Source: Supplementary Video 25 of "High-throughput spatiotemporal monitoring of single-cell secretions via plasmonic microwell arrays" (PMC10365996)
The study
The authors place single living cells in open-top PDMS microwells on a gold nanohole sensor and image light transmitted through it, to follow protein secretion without labels while tracking each cell's position and shape.

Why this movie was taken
It is the optical recording of one cell from a second healthy human donor; a separate movie shows its secretion map. Blood mononuclear cells were stimulated for 5 days with R848 and IL-2, then sorted as antibody-secreting cells (CD19 positive, CD27 and CD38 high). For IgG detection the sensor carries protein A/G. Single panel, greyscale transmitted near-infrared light (about 850 nm LED, 20x objective), no fluorescence. The large ring is the microwell wall (stated well diameter 200 µm); the yellow line is the cell boundary drawn by a machine-learning classifier. A printed clock runs from 0 to 330 min; 34 frames, so about 10 min apart. No scale bar.

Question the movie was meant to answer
What do the cell's position, shape and appearance do over the recording, and does the drawn outline follow the cell?

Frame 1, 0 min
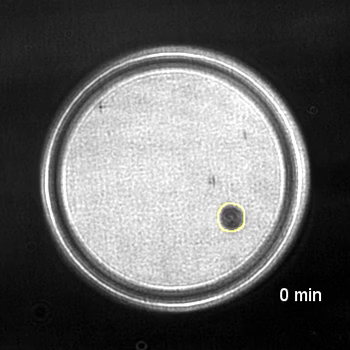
The system is one human antibody-secreting cell, a plasmablast-like B cell, alone in a microwell. Five days of R848, which acts through TLR7/8, with IL-2 drove blood B cells toward this state. Such cells typically expand their endoplasmic reticulum, assemble immunoglobulin there, and send it through the Golgi in vesicles that fuse continuously with the plasma membrane, so secretion needs no fresh trigger. IgG leaving this cell would diffuse through the medium and be caught by protein A/G on the gold floor. This recording cannot show that; it follows the cell body, whose position and outline are needed to interpret the separate secretion map. Sorting on CD19, CD27 and CD38 does not by itself prove that this cell makes IgG.

At the start the cell is nearly round, about a tenth longer than wide, smooth-edged and isolated, resting a little over halfway from the well centre to the wall. It shows no protrusion, leading edge or blebs, as expected of a weakly adherent lymphocyte. It darkens the transmitted light by scattering and refraction, and the rings inside it are probably diffraction rather than organelles. Scaled to the well, the dark disc spans roughly 20 µm, large for a plasmablast, so optical spread may enlarge it. The classifier's outline encloses the whole cell with a small margin. One frame cannot establish viability or motility.

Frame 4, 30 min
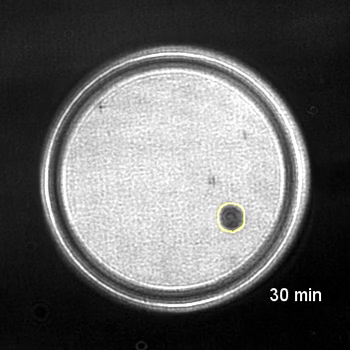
The cell stays put for the first 30 minutes, shifting by no more than a few tenths of a micrometre and keeping its nearly round, smooth-edged shape, with no blebbing, swelling or polarised front. It is therefore not crawling. That alone is not unusual for this lineage: in mouse bone marrow about 60% of plasma cells displace at only about 0.2 µm per minute and the rest at about 1 µm per minute (PMC11466647). Even the slow group would have moved some 6 µm by now, so this cell is stiller than either.

Its stillness also suggests that something holds it. A free cell of this size resting on the floor should wander by several micrometres in half an hour through thermal motion alone. Weak, nonspecific adhesion is the likely anchor; protein A/G gripping IgG on the cell surface is a more speculative possibility.

A fixed cell would act as a stationary source for any released IgG, but immobility says nothing about whether it is secreting, or even conclusively that it is alive. The classifier's outline still encloses the cell, and its tiny edge changes are segmentation jitter rather than membrane movement.

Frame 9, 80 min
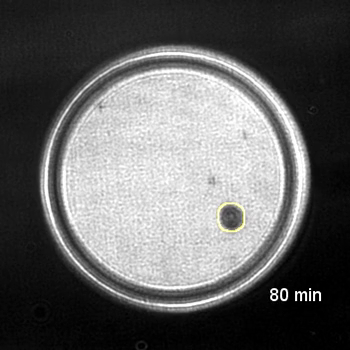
The cell remains anchored and quiescent in outline: through 80 minutes it keeps the same place relative to the floor marks, with the same size and round, smooth edge. Longer stillness strengthens the case for adhesion, since an unattached cell should have drifted further by now, but it does not reveal which molecules hold it.

The cell's sustained darkness also offers modest evidence that it is intact. A cell whose membrane ruptures typically loses cytoplasmic protein, lowering its refractive index and contrast, while apoptosis often brings blebbing and shrinkage; neither appears here. A cell that died earlier without disintegrating is not excluded.

The faint swirl inside the cell varies slightly between frames. Organelle movement could alter its scattering this way, but small focus changes could too, so I would not read it as vesicle traffic. The outline still encloses the cell reliably, though a stationary target barely tests tracking.

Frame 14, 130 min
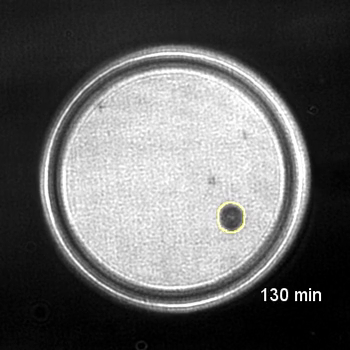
The cell stays anchored, but its optical appearance now shifts. The concentric pattern inside it blurs at 80 to 90 minutes and gives way between 90 and 100 minutes to a more evenly dark body with a small off-round bright streak, which then persists to 130 minutes. The cell also lengthens by about a micrometre and its projected area is now about 8% larger than at the start, with no bleb or leading edge.

The floor marks and wall keep the same sharpness, so a focus drift of the whole field is an unlikely cause. The cell itself has probably changed how it refracts light, through a small change in height or rounding, or by rearranging its nucleus and organelles. A cell that flattens slightly onto the floor would both widen and lose its ring pattern. Cortical actomyosin could drive such a change in a living cell, but slow passive settling or early deterioration could look similar. Nothing here reports secretion.

The outline lengthens with the cell and still encloses it; the growth is small but exceeds the frame-to-frame scatter.

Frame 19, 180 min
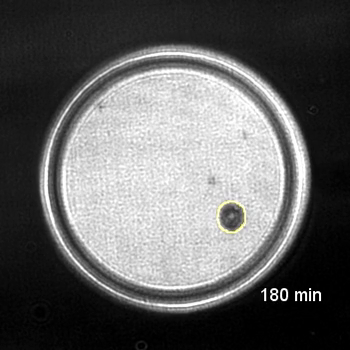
The cell stays anchored while it reorganises more deeply and then begins to change on one side. Between 130 and 150 minutes the streak inside it widens into a brighter central patch, and the internal pattern loses most of its resemblance to the start; from 160 to 180 minutes this new pattern holds nearly still. From about 150 to 160 minutes a small pale spot appears just inside one edge and persists through 180 minutes. Floor marks and wall stay equally sharp, so the cell is changing, not the focus.

The cell margin beside the spot advances by about a micrometre over the same 50 minutes, more than most of the rest of the edge, and projected area reaches about 18% above the starting value. Local spreading onto the floor, or a shallow bulge of membrane, would fit this one-sided growth better than even swelling. The spot itself could be a vacuole, a membrane fold or a small bleb seen from above. Any of these could form in a living cell as its cortex reorganises, or mark early stress. The spot spans about 2 µm, close to the optical blur, so its true size is uncertain and it says nothing about IgG release.

The cell stays dark, with no collapse or fragmentation, so gross rupture remains unlikely. The outline moves outward beside the spot and still encloses the cell, so it follows this real, local change.

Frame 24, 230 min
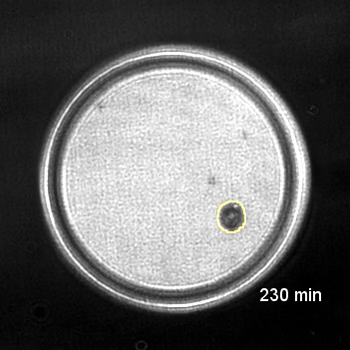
The cell stays anchored while its local remodelling consolidates. The pale spot brightens progressively through 200 to 230 minutes into a sharp point, until it is at least as bright as the bare floor, and it moves about 1.5 to 2 µm outward to the very rim. The central patch and the rest of the cell body hardly change. A spot this bright must focus light rather than merely absorb less, so it is probably a small rounded, refractile structure.

Its persistence and path narrow the possibilities. In other cells, actomyosin-driven blebs typically swell and retract within a few minutes, so a cycling bleb would be unlikely to appear at one site in every frame. A vacuole moving to the membrane, or a bleb whose cortex has failed to pull it back, fits better. A dilated ER compartment packed with immunoglobulin is possible but speculative. Mild stress could produce either of the first two, yet the cell remains dark and whole, without shrinkage or fragmentation.

The growth in area seen up to 180 minutes stops, which argues against progressive swelling. The classifier's outline still encloses the cell and has become slightly angular where the margin bulges beside the spot.

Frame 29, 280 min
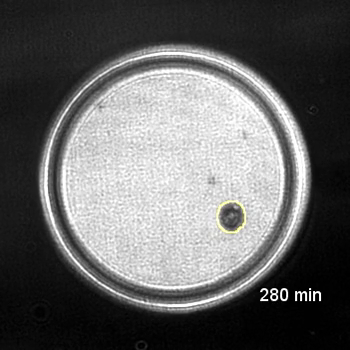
The cell has settled into a near steady state: from 230 to 280 minutes it stays anchored, dark and whole, with little change in size, shape or internal pattern. The pale marginal spot holds its full brightness to 260 minutes, then softens and spreads along the rim at 270 and 280 minutes without leaving its site. Whatever formed it has therefore stopped growing, so it is better described as a lasting vacuole, membrane fold or unretracted bleb. The softening could be a change in its shape or tilt; a slight focus change is also possible, since the floor texture looks a little crisper at these times.

This plateau weakens the idea that the spot began a rapid decline. In the study's own recording of an apoptotic cell, the margin turned irregular at about 50 minutes and within roughly another hour the whole cell was a cluster of bright blebs. Nothing of that kind has followed here about two hours after the spot appeared. A quiet living cell fits, though stillness alone cannot prove viability or show secretion. The classifier's outline keeps enclosing the cell, with only small jitter along its edge.

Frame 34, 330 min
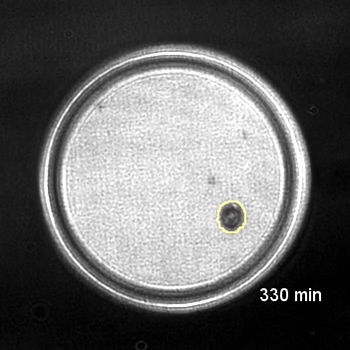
The cell ends the recording much as it was at 280 minutes: anchored, dark, whole and slightly oval, with no visible crawling, division, blebbing cycle or collapse. The marginal spot is drawn out along one direction at 290 to 310 minutes and sharpens again by 320 to 330 minutes, but stays at the same stretch of rim. That is expected of a lasting vacuole, membrane fold or unretracted bleb, which this imaging cannot separate.

Over 330 minutes, then, the cell's centre moved by less than a micrometre. Its length grew by about 2 µm and its width by somewhat over 1 µm, so its projected area rose by about 18%, nearly all of it before 180 minutes and mostly on the side that carries the spot. Its internal pattern changed mainly between 90 and 150 minutes, and the spot finished developing by 230. That course probably reflects slow spreading and cortical or internal rearrangement in a quiet, adherent cell, though these images alone do not exclude a cell that died intact.

Any IgG it released would have come from a nearly fixed source, which simplifies reading the secretion map; release itself is not visible here. The outline encloses the cell throughout and follows its one-sided growth, but such a still cell barely tests tracking.

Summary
The system is one sorted human antibody-secreting cell, probably a plasmablast, alone in a microwell. Such cells typically make immunoglobulin in an expanded endoplasmic reticulum and export it continuously through the Golgi. Any released IgG could bind protein A/G on the floor, but this recording shows only the cell body.

The cell stayed in place for 330 min, probably held by weak adhesion, with no crawling, division or fragmentation. It was nearly round and optically steady to about 80 min. Between 90 and 100 min its concentric pattern, probably largely diffraction, gave way to a darker body with a bright streak, which widened into a central patch by 150 min. A pale spot appeared near one edge at 150 to 160 min, moved outward to the rim, and was sharpest from 230 to 260 min; it then softened and sharpened again at the same site. The cell's projected area grew by about 18%, almost all before 180 min and mostly on the spot's side. Slow spreading and cortical or internal rearrangement in a quiet living cell fits best, but mild stress remains possible.

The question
The movie answers the position question clearly: the cell's centre stays within about a micrometre relative to the floor marks and well wall, at 0, 80, 180, 230 and 330 min. It answers shape and appearance partly. The cell starts slightly longer than wide and gains about 2 µm in length and over 1 µm in width by 180 min, more than frame-to-frame scatter, then holds. It also gains a marginal spot (180, 230 and 330 min), but the images cannot identify the structures behind these changes. The outline encloses the cell throughout with a small margin and moves out where the cell margin does, so it follows small shape changes. Whether it can follow a moving cell is barely tested. Viability and secretion are not shown here.

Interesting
The secretion map of this same cell changed while the cell did. Signal hugging the outline was absent at 0 min, faint by 30, clear by 90, higher still by 180, roughly level to 290, and higher again at 330. From about 150 min it was strongest on the side where the margin advanced and the spot formed. This favours a cell that keeps releasing IgG and argues against early intact death. I am unsure whether the one-sidedness is local release, though, because an advancing cell edge might alter the sensor signal directly. The same cell type on a floor without protein A/G would test this.

The marginal spot lasted almost three hours. It could be a vacuole, membrane fold, unretracted bleb or dilated endoplasmic reticulum. I am fairly sure it belongs to the cell, since the floor marks did not change similarly, but unsure what it is. Membrane and ER dyes with confocal imaging would separate these options, and annexin V with a dead-cell dye would test for stress.

The cell hardly moved, although an unattached cell should wander by thermal motion. I am fairly confident that something holds it; nonspecific adhesion is likelier than protein A/G gripping surface IgG. The first donor's cell also kept its place, in an elongated shape. Comparing floors with and without protein A/G, or with its binding sites blocked, would test this.

The cell changed its optical pattern before the spot appeared. It may have flattened or rearranged its nucleus and organelles; confidence is low because small height changes could look similar. Quantitative phase imaging with a nuclear dye would test this.

